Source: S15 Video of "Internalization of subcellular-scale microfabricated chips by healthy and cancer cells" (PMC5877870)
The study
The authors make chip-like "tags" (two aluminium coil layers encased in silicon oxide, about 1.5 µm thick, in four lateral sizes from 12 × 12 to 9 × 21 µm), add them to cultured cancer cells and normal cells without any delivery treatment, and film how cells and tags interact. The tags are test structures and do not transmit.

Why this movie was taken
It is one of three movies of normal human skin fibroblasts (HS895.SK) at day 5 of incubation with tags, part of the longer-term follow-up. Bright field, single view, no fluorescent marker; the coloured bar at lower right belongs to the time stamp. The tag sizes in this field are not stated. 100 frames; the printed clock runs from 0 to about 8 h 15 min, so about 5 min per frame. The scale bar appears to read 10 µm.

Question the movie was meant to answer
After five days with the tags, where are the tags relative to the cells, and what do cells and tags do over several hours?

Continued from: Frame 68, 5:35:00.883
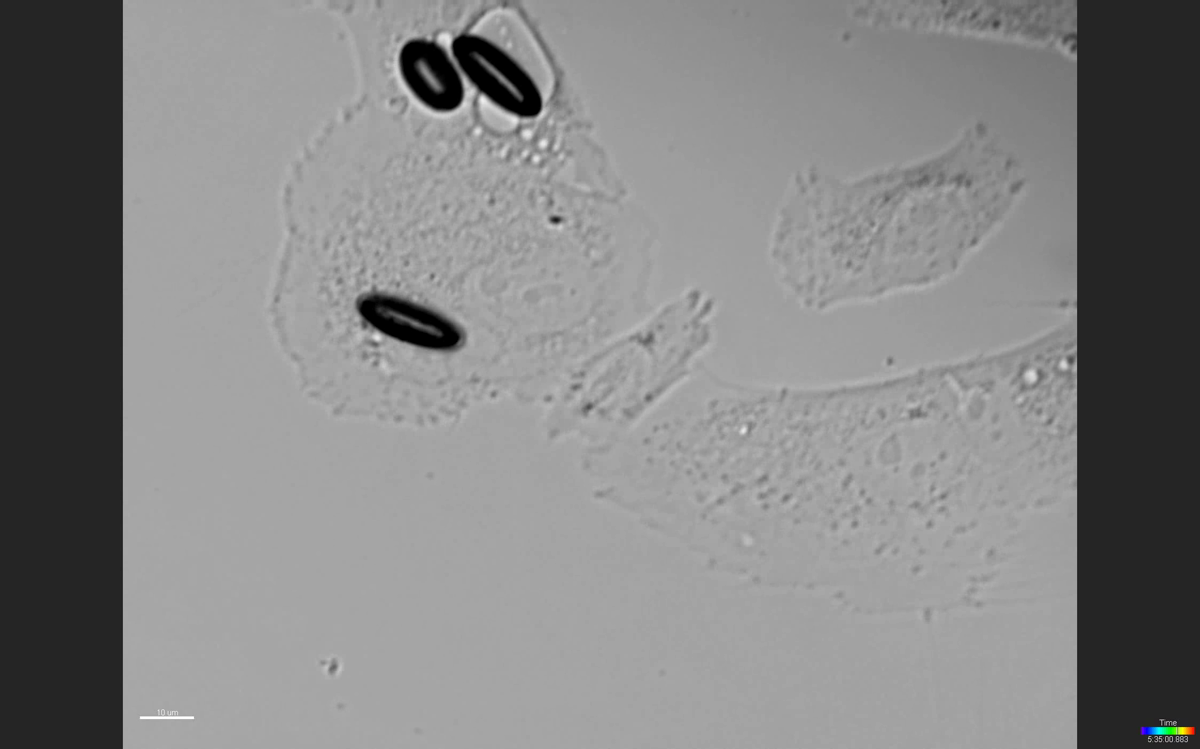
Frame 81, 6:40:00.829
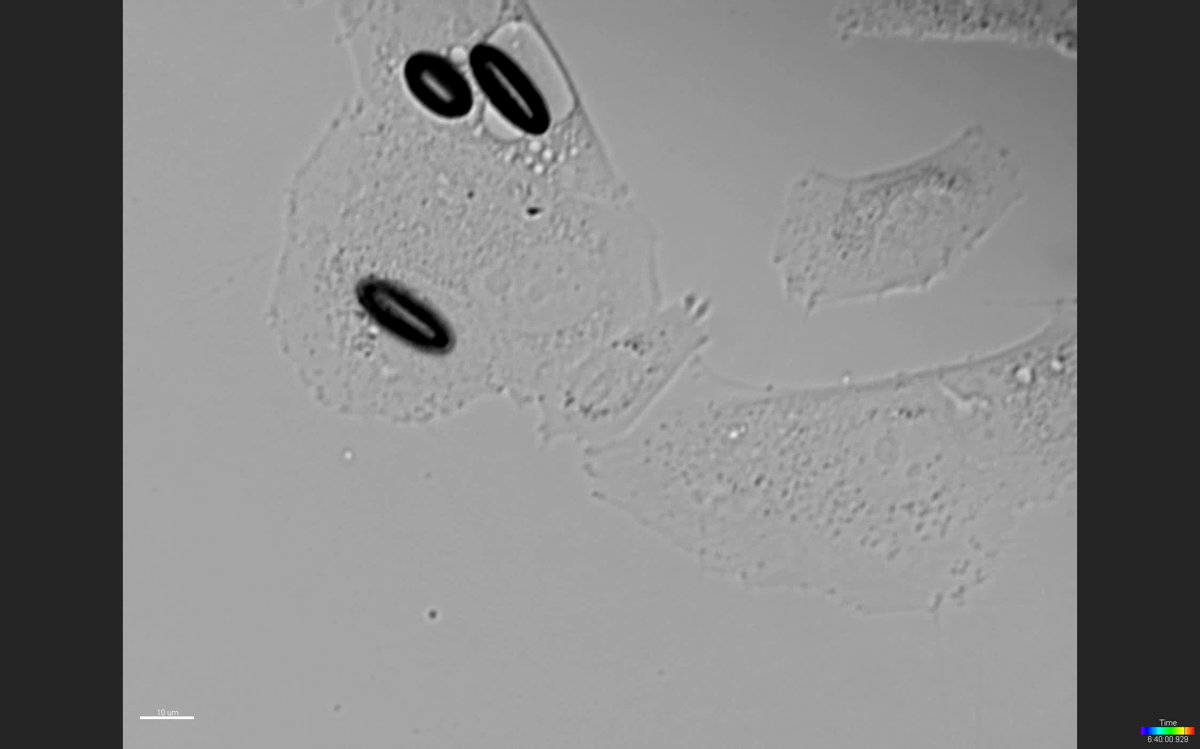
The fibroblast re-tensions the edge beside the paired tags: the flap and notch are gone by about 6:00 and the edge stays straight, as if adhesion and actomyosin pull were restored. Meanwhile the dark granule creeps steadily about 4 µm away from that edge, while the nucleoli shift only about 1 µm, so the earlier shared interior movement has broken up again.

The lone tag is carried about 3 µm toward the nucleus by about 6:05 and then more than 4 µm back, so its net shift of 1–2 µm hides a round trip. Its angle wavers by up to about 8° until roughly 6:20, then swings about 15° in 20 minutes as the return runs to its end. Transport and torque acting together on one tag, while its surroundings do something else, suggest a local imbalance of forces, not bulk flow. Its outline blurs late in this interval, but so does the focus of the whole field.

The paired tags move 2–3 µm inward and turn in opposite directions by 8–10°. The longer one still carries its large, sharply bounded clear lobe and the rounded body on its other side, strengthening the vacuole reading.

The wedged body's granule-ringed oval, probably its nucleus, comes into view as its dark folds fade, mostly because focus has changed. The separate cell remains in place, with concave edges between anchored corners.

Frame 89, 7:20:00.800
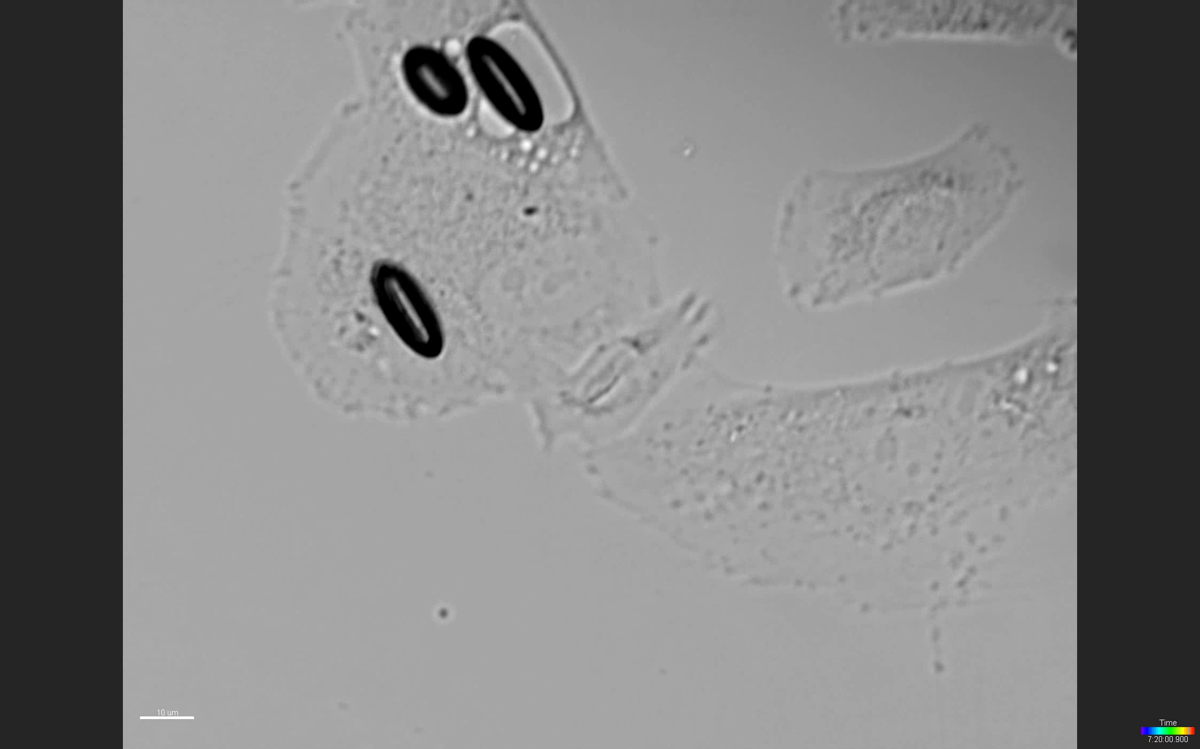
The fibroblast keeps turning its lone tag the same way, by another 20–25°, almost all of it by about 7:05, after which the angle wavers by up to 6°. The tag's projected width also grows, to about 10–15% more than it was at similar focus earlier, while that of the longer paired tag stays constant, so the lone tag has probably rolled flatter as it turned. Its centre moves only 1–1.5 µm while the nucleoli shift about 3 µm away from it. The dark granule and paired tags move only about 1 µm, so the forces remain local, probably cortical flow or motor pulling. The neighbouring granules become exposed again as the tag's outer end pivots away.

The paired tags both turn back, the shorter by about 7° and the longer by about 4°, and the clear lobe keeps its size, so the probable vacuole around the longer tag is stable for now.

The wedged body shows lengthwise folds again across its granule-ringed oval, but these return whenever the focal plane moves this way, so renewed contraction is not established. From about 6:55 a thin, beaded thread comes in along a faint line leading to the second fibroblast's edge and is drawn toward that cell at about 3 µm per 5 minutes, with its tip about 10 µm from the edge by 7:20. It is probably a retraction fibre being taken in, not a new protrusion. The separate cell rounds its corners without migrating.

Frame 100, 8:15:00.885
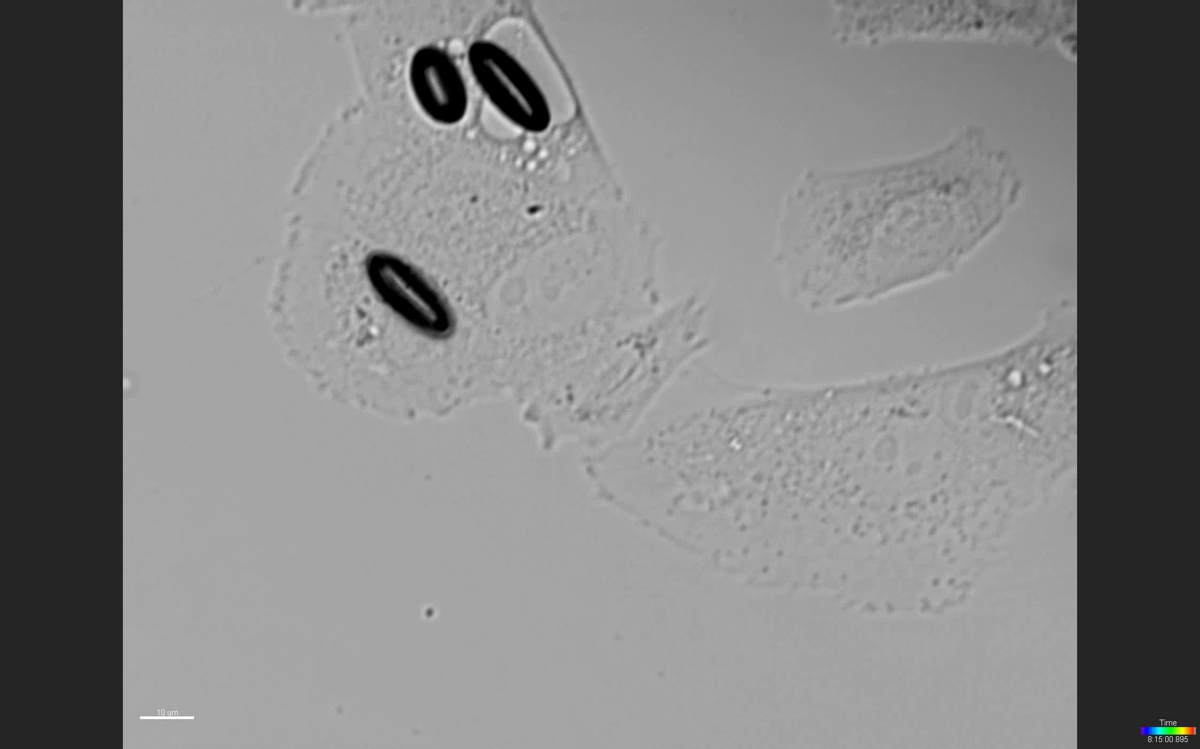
The fibroblast is still steering its lone tag at the end of the movie. The tag first turns about 11° further the same way until roughly 7:35, then reverses and swings back about 25°, still turning in the last frame. It also moves about 3 µm toward the paired tags while the nucleoli shift about 2 µm the other way and the dark granule only about 1 µm. Local, competing forces, probably cortical flow or motors, still explain this better than bulk flow.

The paired tags turn in opposite directions, the shorter by about 16° and the longer by about 5°. The rounded clear body stays on one side of the longer tag and the clear lobe on the other. This fits a vacuole spanning it, although uptake of the lone tag remains unproven.

The second fibroblast finishes drawing in the beaded thread, which reaches its edge by about 7:35, leaving only a short stub. The wedged body's folds fade and its border with the tag-bearing fibroblast is hard to follow, which probably reflects overlap and a change of focus.

All three tags stay with a spread, active fibroblast for eight hours, without net migration.

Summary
A spread fibroblast holds its outline through balanced adhesion and protrusion while cytoskeletal forces rearrange its interior. One tag-bearing cell kept nearly the same visible footprint for 8 h 15 min. Within it, the lone tag turned by nearly 100° to a maximum at about 7:35, in episodes with pauses and reversals, and then swung back about 25°, leaving about 75° net. The main episodes were early swings to about 0:45, a turn between 3:50 and 4:25, a larger one between about 6:20 and 7:05, and the final reversal, still running at the end. The tag ended about 9 µm nearer the paired tags' side, while the nucleoli ended 7–8 µm displaced the opposite way. Cortical actomyosin flow or motor pulling probably acts unevenly along the tag.

The paired tags also moved inward, by about 6 µm, and turned and slid against each other. Clear spaces lay on both sides of the longer one from the first frame; they sharpened as focus improved, came fully into view as the pair moved inward, and lasted to the end without swelling. The outer lobe became about 2 µm shallower. The taut edge near the pair gave way around 5:35 and was straight again by 6:00. Neighbouring cells remodelled their edges without migrating far. Focus swung several times, so the coming and going of folds and blurred outlines is not read as biology.

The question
Partly answered. At day 5, all three visible tags lie within the outline of one fibroblast; the neighbours show none. Over eight hours the tags stay with that cell and are repeatedly shifted and turned, while it remains spread, active and intact, without visible division or net migration. The frames at 0:00, 2:25, 4:25, 5:35 and 8:15 show this. Whether the tags are inside is less certain. The clear lobe and rounded body flanking the longer paired tag (0:00–8:15, with the lobe's whole outline in view from about 5:35) support a vacuole and therefore uptake. The lone tag has no such compartment, and bright field cannot exclude its lying on top. One field without a tag-free comparison cannot establish normal health.

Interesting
1. The longer paired tag sits in a large clear space, whereas the lone tag shows none. This could be a swollen phagosome or lysosome, with the lone tag in a tightly fitting membrane, in cytosol or on the surface. In HeLa cells, 3 µm silicon chips were found in loose membrane compartments (PMC7279308), and the study's other day-5 fibroblast movies also show tags both beside large clear vacuoles and without them. A vacuole is fairly likely; its identity is unknown. LAMP1 and membrane labels, a pH sensor and electron microscopy would tell.

2. The lone tag and nucleus often moved in opposite directions under an almost fixed margin, and the tag made a round trip of 3–4 µm between 5:45 and 6:40. The tag may report local cytoskeletal torque and flow. I am confident of the motion, not the cause. Imaging actin and microtubules while inhibiting myosin II or dynein, or depolymerising microtubules, would separate the sources.

3. The lone tag and the pair converged by about 14 µm, both moving inward. This could be slow transport toward a central, lysosome-rich region, or chance drift, given the reversals. My confidence is low. Tracking many tags relative to a labelled centrosome for longer would test it.

